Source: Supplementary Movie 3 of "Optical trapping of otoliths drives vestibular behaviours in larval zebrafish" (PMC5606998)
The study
The authors aim a focused 1064 nm infrared laser (optical trap, OT) at the utricular otoliths (ear stones) of live 6-day-old zebrafish larvae, to test whether force on an otolith can act as a fictive vestibular stimulus in a stationary animal. Behaviour is filmed with cameras.

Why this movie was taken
It compares two laser positions on one otolith at the same power, 600 mW. Part 1 (labelled in the frames) is a trap at the otolith centre, a control position where no coherent force is expected; Part 2 is a trap at its lateral edge. The larva (nacre mutant, Tupfel long fin strain) is held dorsal side up in 2% agarose with the tail freed; the head is at the top of the frame. Greyscale camera view, no fluorescent marker described. Protocol exposures last 1 s. Frame rate and scale are not given for this movie. The supplement is inconsistent on whether the left or right otolith is trapped.

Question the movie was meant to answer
What, if anything, does the tail do during each part, and do the two parts differ?

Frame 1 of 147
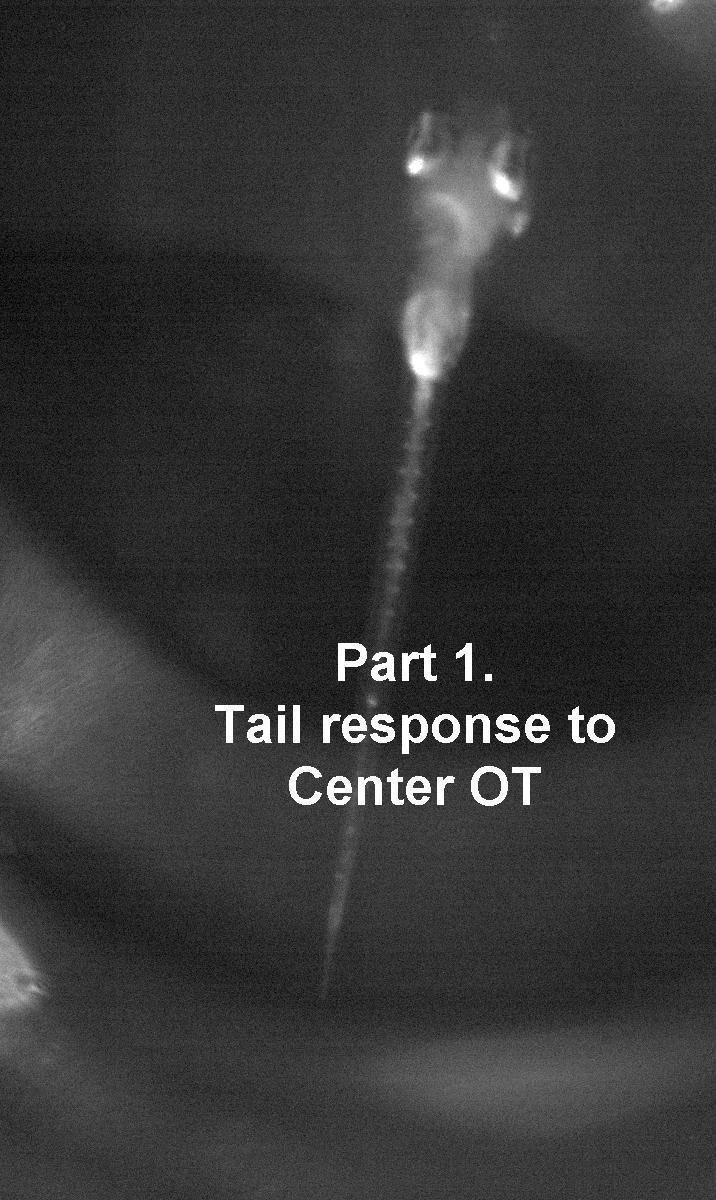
The larva's balance system runs from the ear stones to the tail. In each inner ear a utricular otolith rests on a patch of hair cells. When the head tilts or accelerates, the dense stone lags and shears the hair bundles, whose mechanosensitive channels open or close according to the direction of bending. From other work, hair cells drive vestibular afferents to the hindbrain, where vestibulospinal and other descending neurons recruit spinal motor neurons and the segmented axial muscle, while a parallel pathway turns the eyes. The laser aims to replace inertia with optical force on one stone in a still animal. Part 1 traps the otolith's centre, where forces should largely cancel, so it tests whether light or heating alone moves the tail.

The larva appears to be in a resting posture. Its freed tail extends nearly straight behind the swim bladder, in line with the trunk and without a bend to either side, so axial muscle tone looks balanced left to right. The repeated segments along the tail are probably the myotomes that would bend it. The otoliths are not resolved here, and one frame cannot show whether the laser is on, so this posture serves as the baseline.

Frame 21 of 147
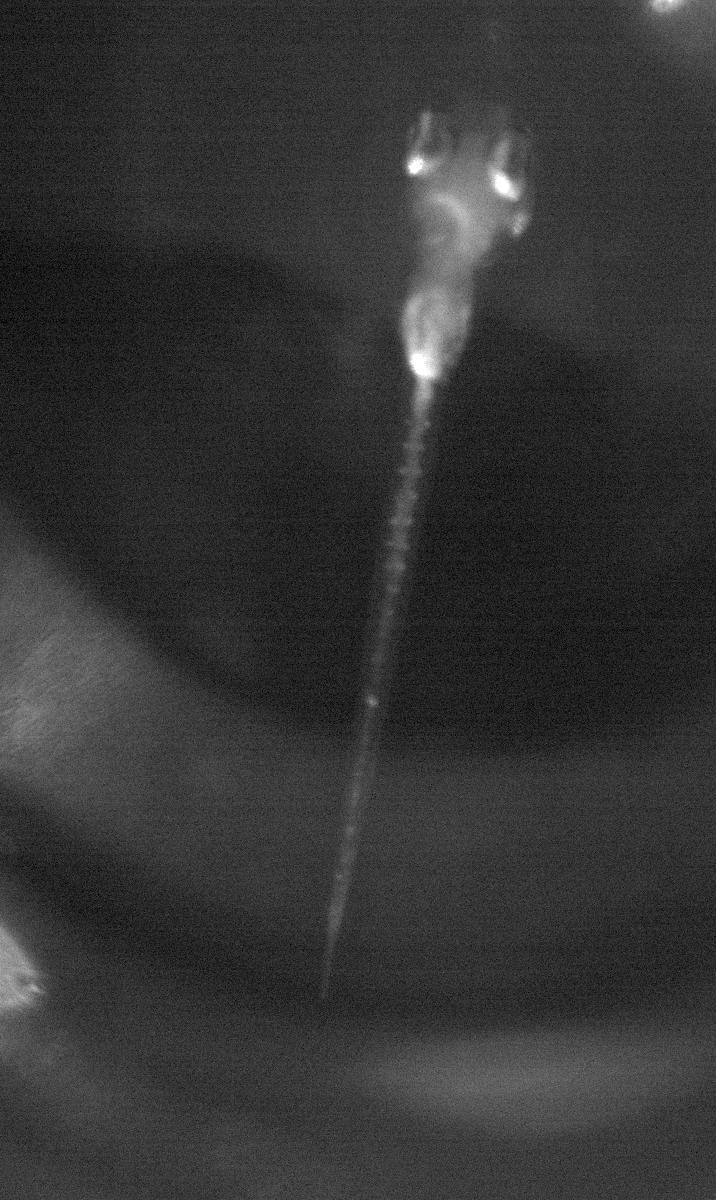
The larva's motor system is still at rest: the tail lies along the same straight line from swim bladder to tip as at the start, and neither side's axial muscle has pulled it into a bend. The bright spot partway down the tail and the tip both keep their positions, and the head and eyes look unchanged at this scale.

This adds less than it seems. The title is shown over one still picture, so the larva is really seen at only two moments, the still and the first live frame, and the time between them is unknown. Balanced or silent left and right motor output at both moments is all that can be said, and a movement before the live recording starts would not be visible. With no exposure label shown, the posture is best taken as the baseline against which the centred trap will be judged.

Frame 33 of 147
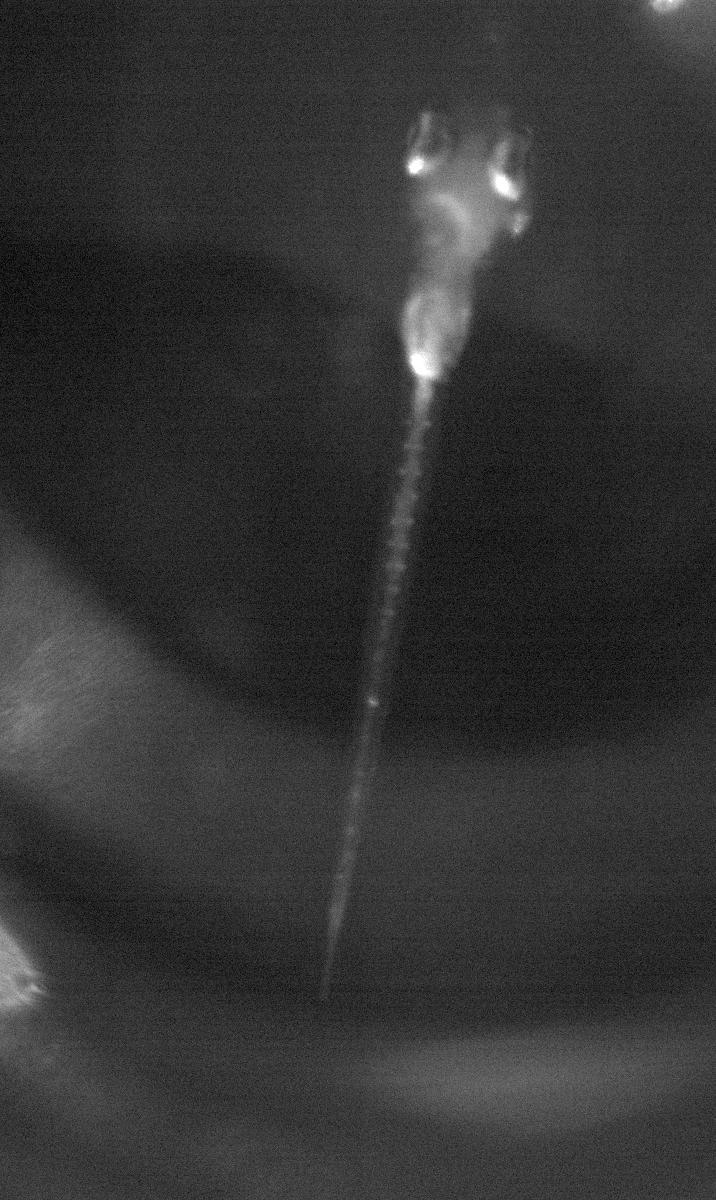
The larva's tail motor system stays quiet through the first stretch of live recording. The tail remains straight from swim bladder to tip in every frame, and the bright spot partway along it does not shift. No bend starts near the trunk and travels tailward, as it would if spinal motor neurons were recruiting the myotomes in sequence, and there is no sustained lean from raised tone on one side. A swim bout would have been caught here, although a twitch much shorter than one frame could still be missed.

This is most simply rest before the laser. No exposure label is shown, and the field does not brighten, as it might if scattered infrared light reached the camera. The stillness therefore says nothing yet about whether a centred trap moves the tail. What it does show is that axial tone is balanced and steady when the otolith is left alone.

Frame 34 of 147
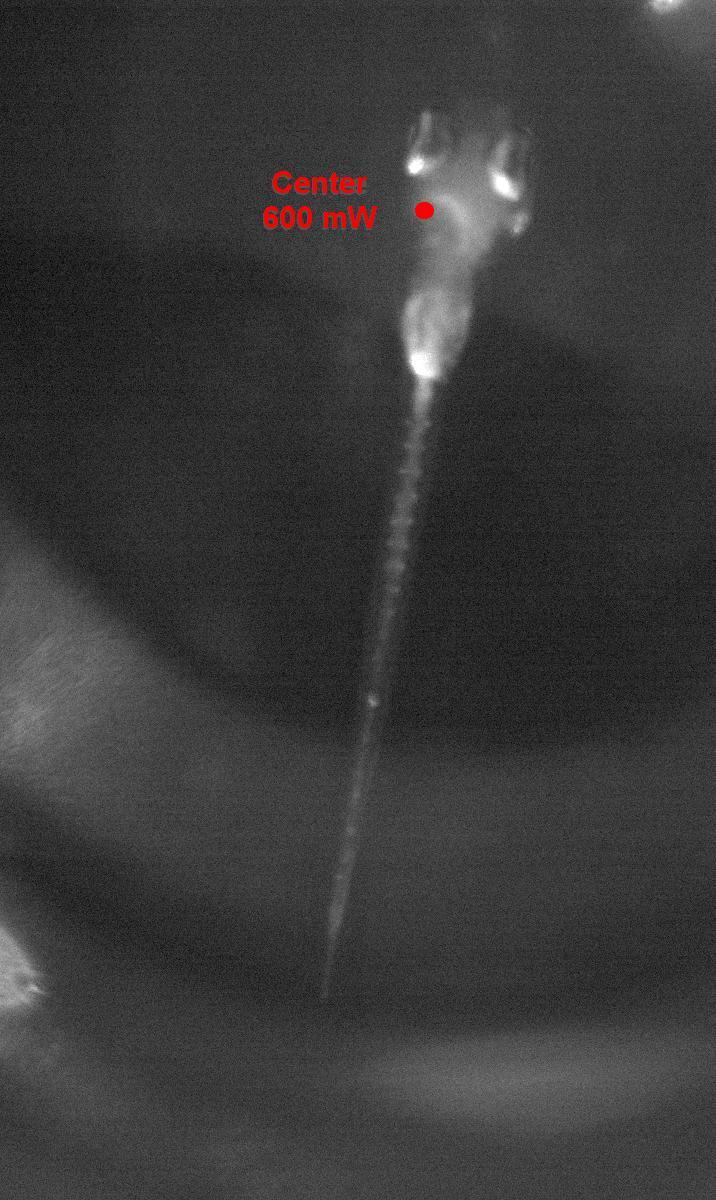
The ear now comes under the centred trap: the label and dot first appear in this frame, just behind one eye where the utricle should lie, and the whole field brightens a little, as expected if scattered infrared light reaches the camera. The brightening suggests that the label marks a real exposure and that the earlier quiet frames were pre-laser baseline. Neither the focused beam nor any movement of the stone can be seen. Which ear this is cannot be settled, because another movie of the study shows the same larva mirror-reversed.

The motor system has not reacted yet, since the tail keeps its straight line to the tip and the eyes hold their position. One frame is weak evidence, though. Hair cell channels open within a millisecond or less of bundle bending, but relay through afferents, hindbrain and spinal motor neurons to muscle adds more delay. The real control test is whether the tail stays still through the rest of the 1 s exposure.

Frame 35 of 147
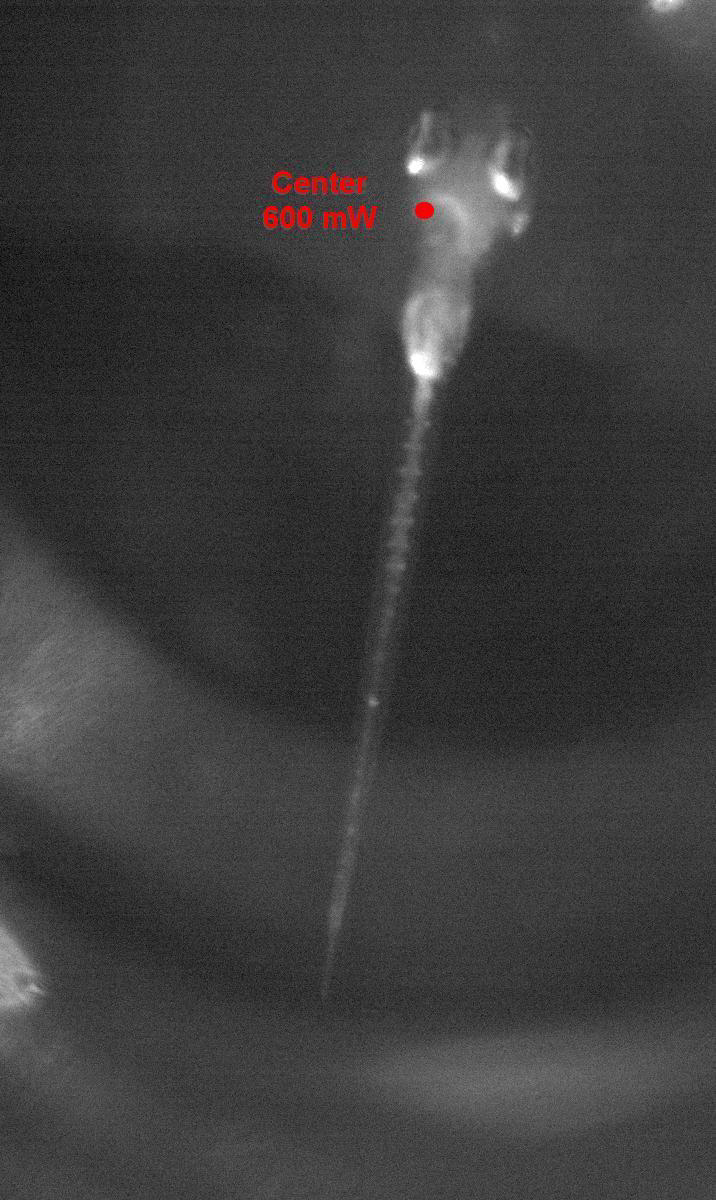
The larva's tail motor system remains at rest one frame further into the marked centre exposure. The myotomes, the bright spot partway along the tail and the tip all hold their places, so neither side's axial muscle has begun to shorten, not even near the trunk where a swim bend would first show. The eyes have not visibly turned either, so there is no sign of output from the parallel eye pathway at this scale.

This adds only a little to the control. With no frame rate given, the step from the previous frame may still be shorter than, or close to, the delay from hair cells to muscle, and too brief for tissue warming to build up. The stillness is consistent with optical forces that cancel across the stone, but it does not yet separate that from a response that is still to come.

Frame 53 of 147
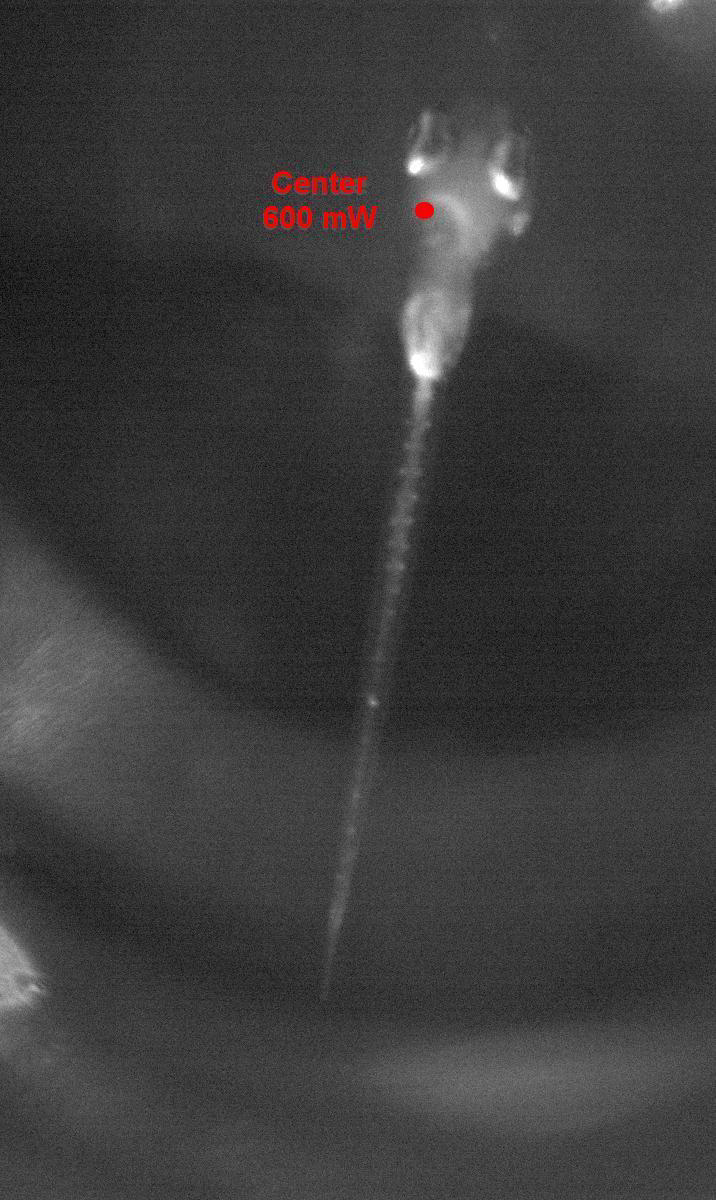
The larva's tail motor system stays at rest well into the marked centre exposure. The axial muscle holds its balanced resting tone: the myotomes, the bright spot and the tail tip all keep their places, with no bend starting near the trunk and no slow drift to one side. The eyes also show no turn at this scale.

This strengthens the control. If the label tracks the 1 s exposure, these 19 frames fit within it, so each lasts about 50 ms or less. A typical larval swim bout, known from other work to last a few hundred milliseconds, should therefore have been caught, though a single brief twitch might not. Light and any heat building up at 600 mW have so far not recruited the spinal motor circuits. Probably the optical forces largely cancel across the stone, leaving hair bundles without a coherent shear. A weak, subthreshold vestibular signal would look the same, as would a larva that is simply unresponsive; the edge trap can help separate these.

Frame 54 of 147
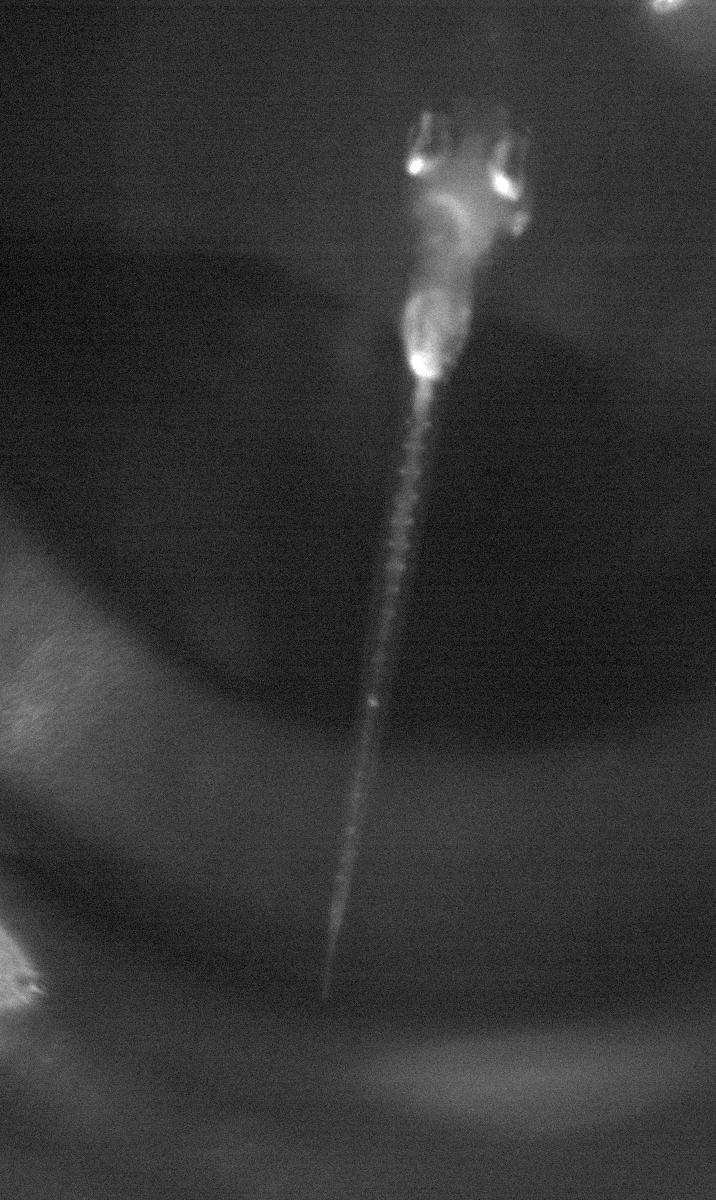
The centred exposure now appears to be over, since its marker is gone, and the larva's tail motor system has come through it without a visible response. The axial muscles hold the same balanced resting tone: the myotomes, the bright spot along the tail and the tip have not moved, and the eyes show no turn.

If the marker spans the whole 1 s pulse, about 20 frames cover it, or roughly 50 ms each. Light and accumulated heat at 600 mW were therefore not enough to recruit spinal motor neurons visibly, and the otolith probably felt little net sideways force.

Switching off is also a test. Had the trap been holding the stone off its rest position, its release would let the hair bundles spring back, and afferents could signal that change. No such off-response shows yet, but one frame may be too soon for the relay to muscle.

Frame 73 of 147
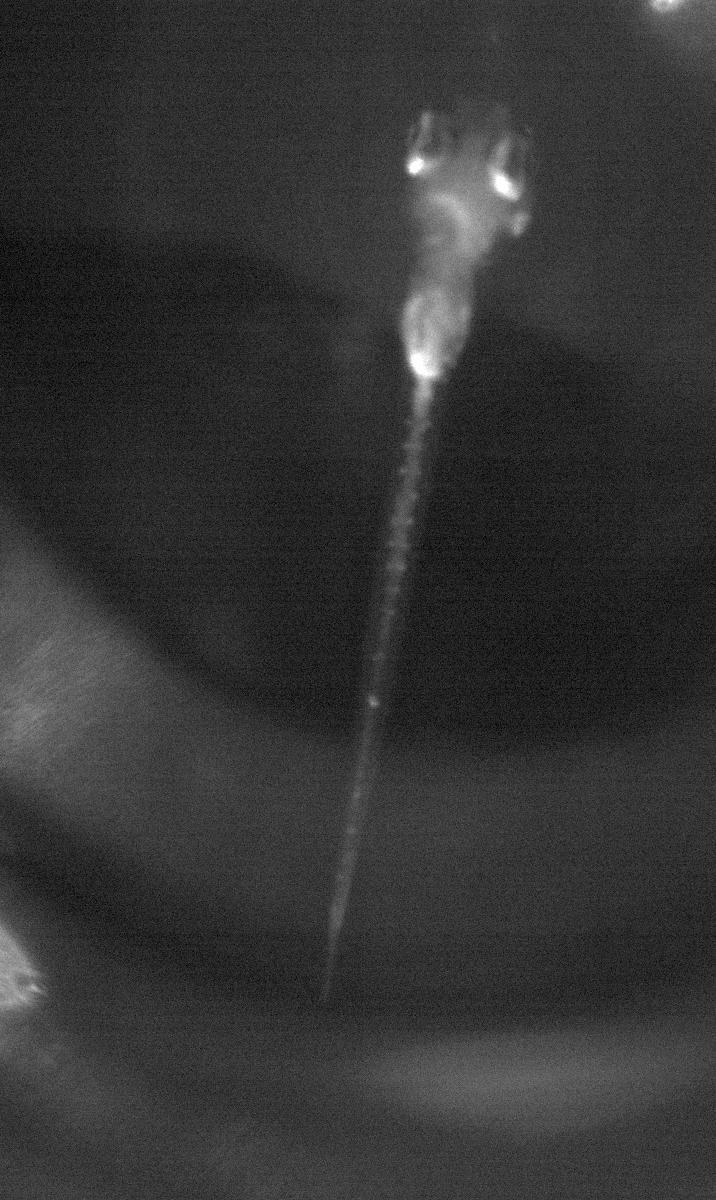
The larva's tail motor system stays at rest after the centred exposure, so the off-test left open earlier also comes out negative. No flick or bout appears in any frame. The only change is a very slow creep of the tail to one side, about a tenth of a degree over the whole interval, too slow and too small for a reflex contraction. Passive drift in the water or a tiny fluctuation in axial tone would explain it. The eyes do not visibly turn. If each frame lasts about 50 ms, this covers roughly 1 s, far longer than the relay from hair cells to axial muscle needs.

Release of the stone therefore did not visibly recruit spinal motor neurons, and no delayed reaction to heat appeared. This fits a centred otolith that was hardly displaced, leaving little hair bundle deflection to undo. The stone itself is not resolved, so small subthreshold changes in afferent firing remain possible. An unresponsive larva would look the same, so the edge trap is still needed to show that this animal can respond.

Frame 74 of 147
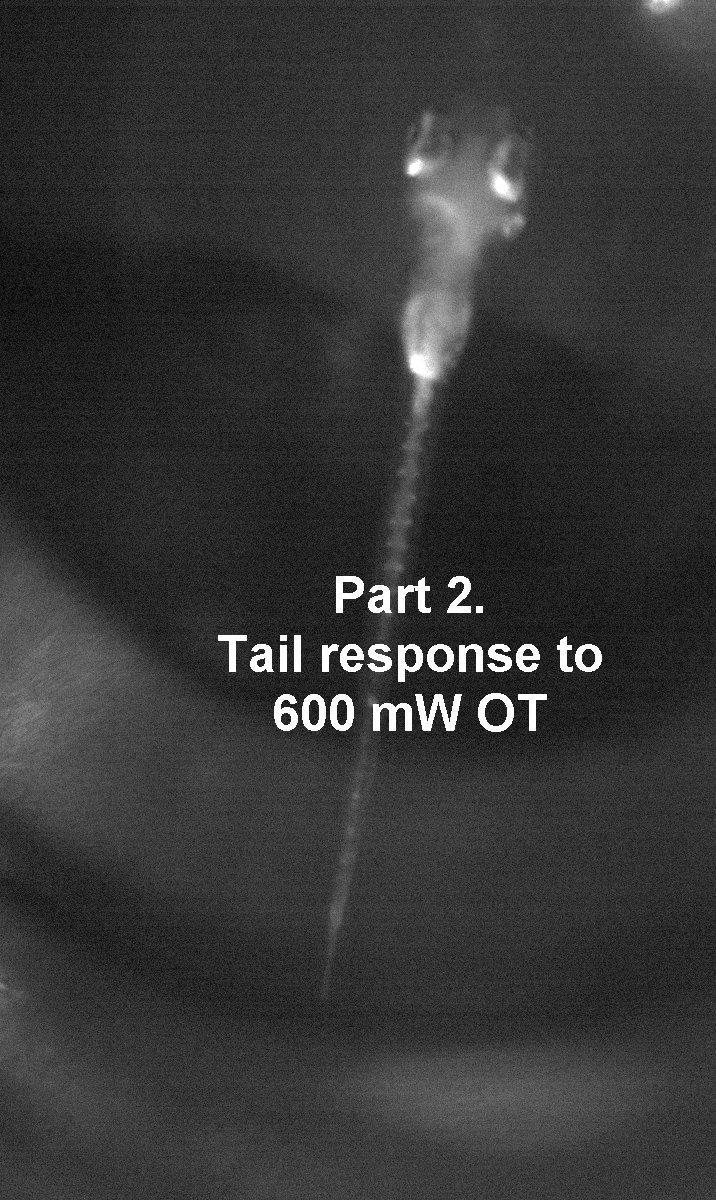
The larva begins Part 2 in nearly the same motor state as the control, with balanced resting tone in its axial muscles. The tail runs straight from swim bladder to tip along almost the same line as before, and the eyes look unchanged, though the title covers some of the mid-tail. The changed surroundings mark a cut to a separate recording. The order of the two recordings and the time between them are unknown, so the matching posture cannot show what the centred exposure left behind. It does give both trap positions a similar starting point.

No exposure marker is present, so this is probably pre-laser baseline. What should change next is the mechanics. From related work, trap force on an otolith is radial and greatest close to its edge (PMC7705743). At the same power, a trap at the lateral edge should therefore draw the stone sideways toward the beam and shear its hair bundles coherently, exciting or silencing hair cells according to their orientation. If the tail then moves, force on the otolith becomes a better explanation than light or heat alone, although beam position also alters which tissue is heated.

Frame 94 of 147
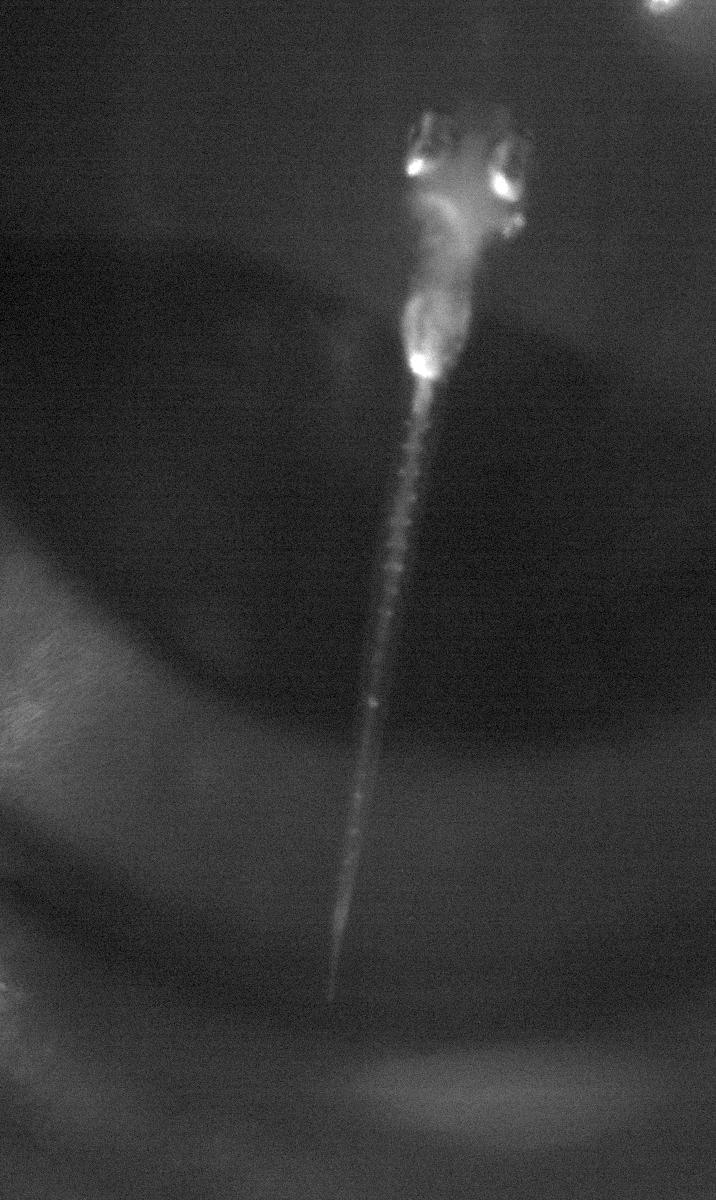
The larva's motor system is at rest in what is probably the pre-laser baseline of Part 2. The title has been shown over a single still picture, so this is the first live view of the larva in this part, and no exposure marker is present. The trunk and the front half of the tail lie almost where they did in the still, and the eyes hold their position, so axial muscle tone is close to balanced.

The last part of the tail lies slightly to one side of its place in the still, by about half a degree and less than the tail's width. If the view is not mirrored, this is toward the larva's right. There is no bend near the trunk, as a swim bout would produce. The shift may have built up over an unknown time between the two pictures, through passive drift of the freed tail or a small change in tone.

The resting posture is therefore not perfectly fixed. A tail response to the edge trap should exceed this shift and begin with the exposure before it can be credited to hair bundle shear.

